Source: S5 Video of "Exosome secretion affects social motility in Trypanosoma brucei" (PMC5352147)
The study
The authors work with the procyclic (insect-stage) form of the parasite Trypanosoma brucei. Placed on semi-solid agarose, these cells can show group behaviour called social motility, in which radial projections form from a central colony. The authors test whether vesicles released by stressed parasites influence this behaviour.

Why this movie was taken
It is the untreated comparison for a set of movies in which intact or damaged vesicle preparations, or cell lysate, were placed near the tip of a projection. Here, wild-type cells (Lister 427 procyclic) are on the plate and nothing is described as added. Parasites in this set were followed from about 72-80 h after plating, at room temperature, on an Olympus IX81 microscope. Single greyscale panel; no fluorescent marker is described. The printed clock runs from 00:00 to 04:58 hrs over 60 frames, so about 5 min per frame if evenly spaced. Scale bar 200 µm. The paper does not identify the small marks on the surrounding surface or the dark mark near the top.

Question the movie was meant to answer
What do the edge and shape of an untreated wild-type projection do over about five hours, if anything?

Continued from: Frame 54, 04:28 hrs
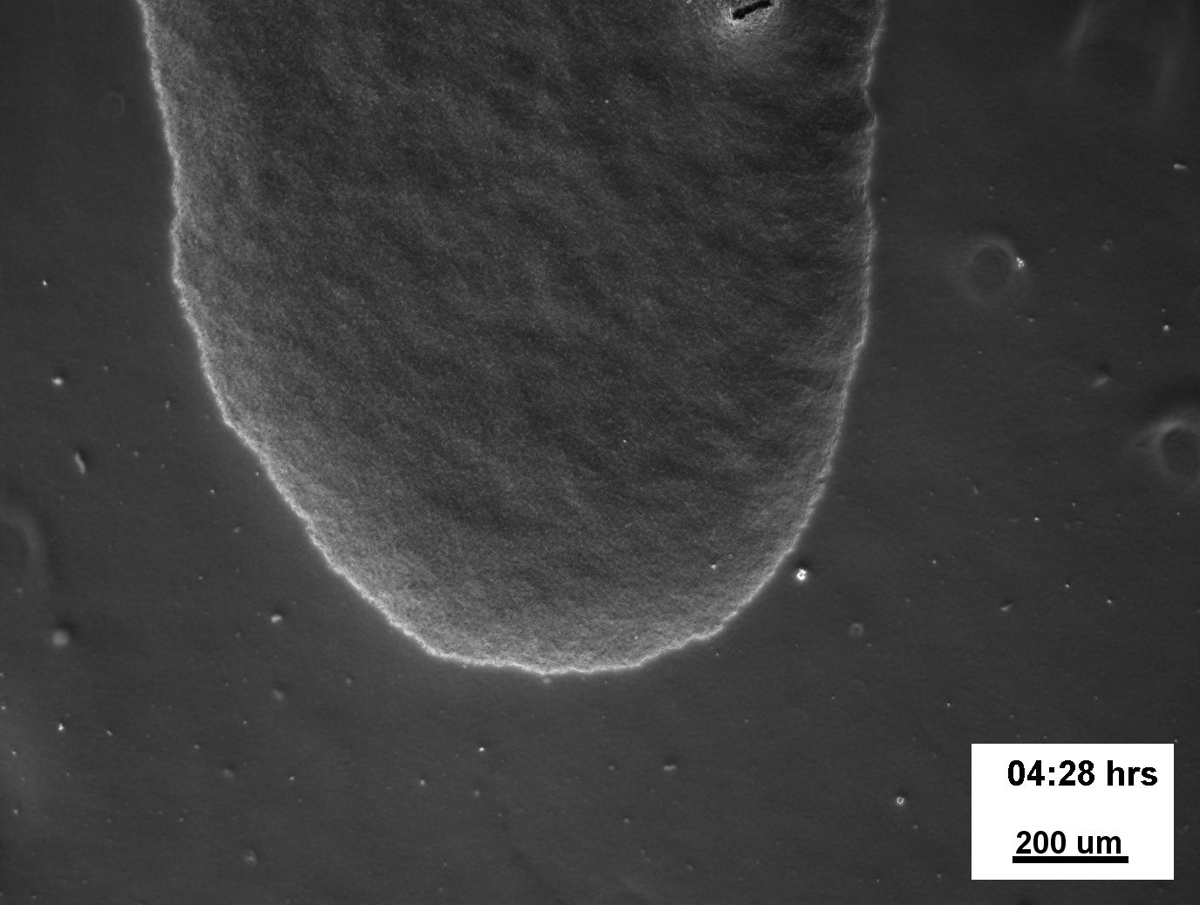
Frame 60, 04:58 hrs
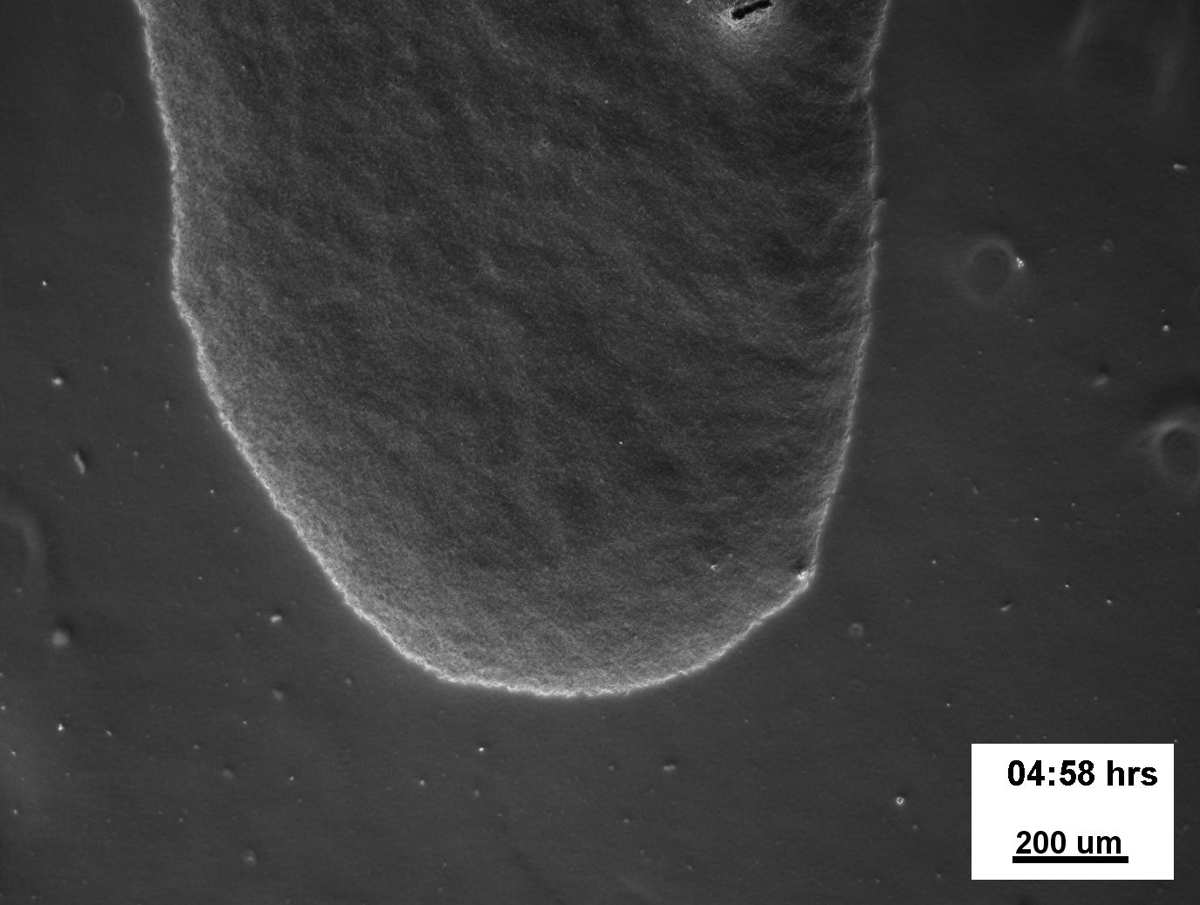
The projection keeps advancing, its tip gaining about 35-40 µm in 30 min (roughly 1.2 µm/min). This is slower than the last interval but within the range already seen, so there is no sign of a stall.

The front reaches out and closes about half of the gap to the bright surface mark by 04:38, then by 04:43 is drawn into a sharp point on it, with concave edges on either side. At 04:48 a second corner stands at a tiny mark nearer the tip, and it rounds off within 10 min. The hollows mostly fill, and by the end the margin lies just beyond the bright mark. That order fits capillary wetting first, followed by fluid and flagellates spreading in behind. The corner on the bright mark still stands after 15 min, perhaps because this larger particle holds the meniscus longer. The internal speck only hovers, showing no steady tipward flow.

Across the movie, the untreated community advances about 440 µm, averaging nearly 1.5 µm/min, as a cohesive lobe with a shifting, locally deformed edge. Its uneven growth adds up to a gentle lean: the tip ends about 85 µm toward the flank that bears the dark mark. The lobe in view grows by about two thirds, whereas cells dividing roughly once a day, as plated communities do in other work (PMC8807625), would add about 15% in five hours. Cells probably also arrive from behind, or spread more thinly. The community shows no sustained retreat or branching, and no cells visibly escape.

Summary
The projection is a cohesive community of procyclic *T. brucei* in what is probably a thin fluid layer. Flagellar pushing, wetting of the gel and cell supply from behind or by division probably combine to move its edge, but individual cells are not resolved. From 00:00 to 04:58 the tip advances about 440 µm onto open agarose. It covers roughly 140 µm by 01:15 (about 1.9 µm/min), then settles near 1.4 µm/min, with short slower and faster spells. The shoulders fill outward while the rear flanks move little, so the lobe lengthens at about 1.2 mm width, only slightly broader at the end. Growth shifts between tip and shoulders, most clearly around 02:26 and 03:47, and adds up to a gentle lean of about 85 µm toward the flank bearing the dark mark. The lobe in view grows by about two thirds, more than the roughly 15% expected from one division a day (PMC8807625), so cells probably arrive from behind or spread more thinly. Surface marks shape the edge: a flank bulge forms on one at about 01:26, and temporary corners form around a pair near 03:07, another mark after 03:47 and a tiny one at 04:48. The front is drawn to a point on a larger mark at 04:43, and that corner remains at the end.

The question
The untreated projection keeps advancing for the whole five hours, staying one rounded lobe with a continuous margin. The movie answers this clearly for this projection: the frames at 00:00, 01:15, 02:26, 03:47 and 04:58 each show the tip farther out relative to fixed marks. Its shape changes only modestly, through lengthening, uneven shoulders, a slight lean and local corners; it does not retreat, branch or turn sharply. The pace is near the 2.3 µm/min reported for a projection elsewhere (PMC2813273), and a wild-type projection in the same paper's S10 movie advances at about 2 µm/min. As a baseline for the wider study the answer is still partial. One projection cannot show normal variation, whether adding control fluid alone would disturb the edge, or how vesicles act. The movie also cannot identify what drives the advance.

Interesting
1. Surface particles deform the edge: the margin sharpens on contact at about 01:26, 03:07, just after 03:47, 04:43 and 04:48, although some tiny marks are covered with no effect. Capillary wetting is likely (moderate to high confidence), because in the S10 movie a retreating wild-type edge clings to a surface mark, necks and leaves a drop on it, which then spreads to the next mark. This matters because a small edge change need not mean attraction. Inert beads placed ahead of wild-type and motility-deficient communities, and ahead of a cell-free fluid edge, would test it.

2. Older flanks barely move while the cap advances. The contrast is clear; its cause is a guess. In other work flank cells move freely out and back (PMC2813273), which argues against a fixed barrier and leaves lower cell density, weaker outward bias or a temporary hold on the fluid edge. Sparsely labelled cells plus fluid-height profiling, on gels of varied wetness, could separate these.

3. Streaks inside the lobe rearrange completely between images 5 min apart. A speck, probably a mark picked up by the front near 01:50, drifts both tipward and rearward and ends about 70 µm farther back while the front moves on about 250 µm. The front therefore does not carry a loose particle along with it. This fits shifting local flows or jostling rather than a steady supply current (low confidence, since it rests on one particle). Tracer beads and labelled cells, imaged every second or faster, would map the motion.

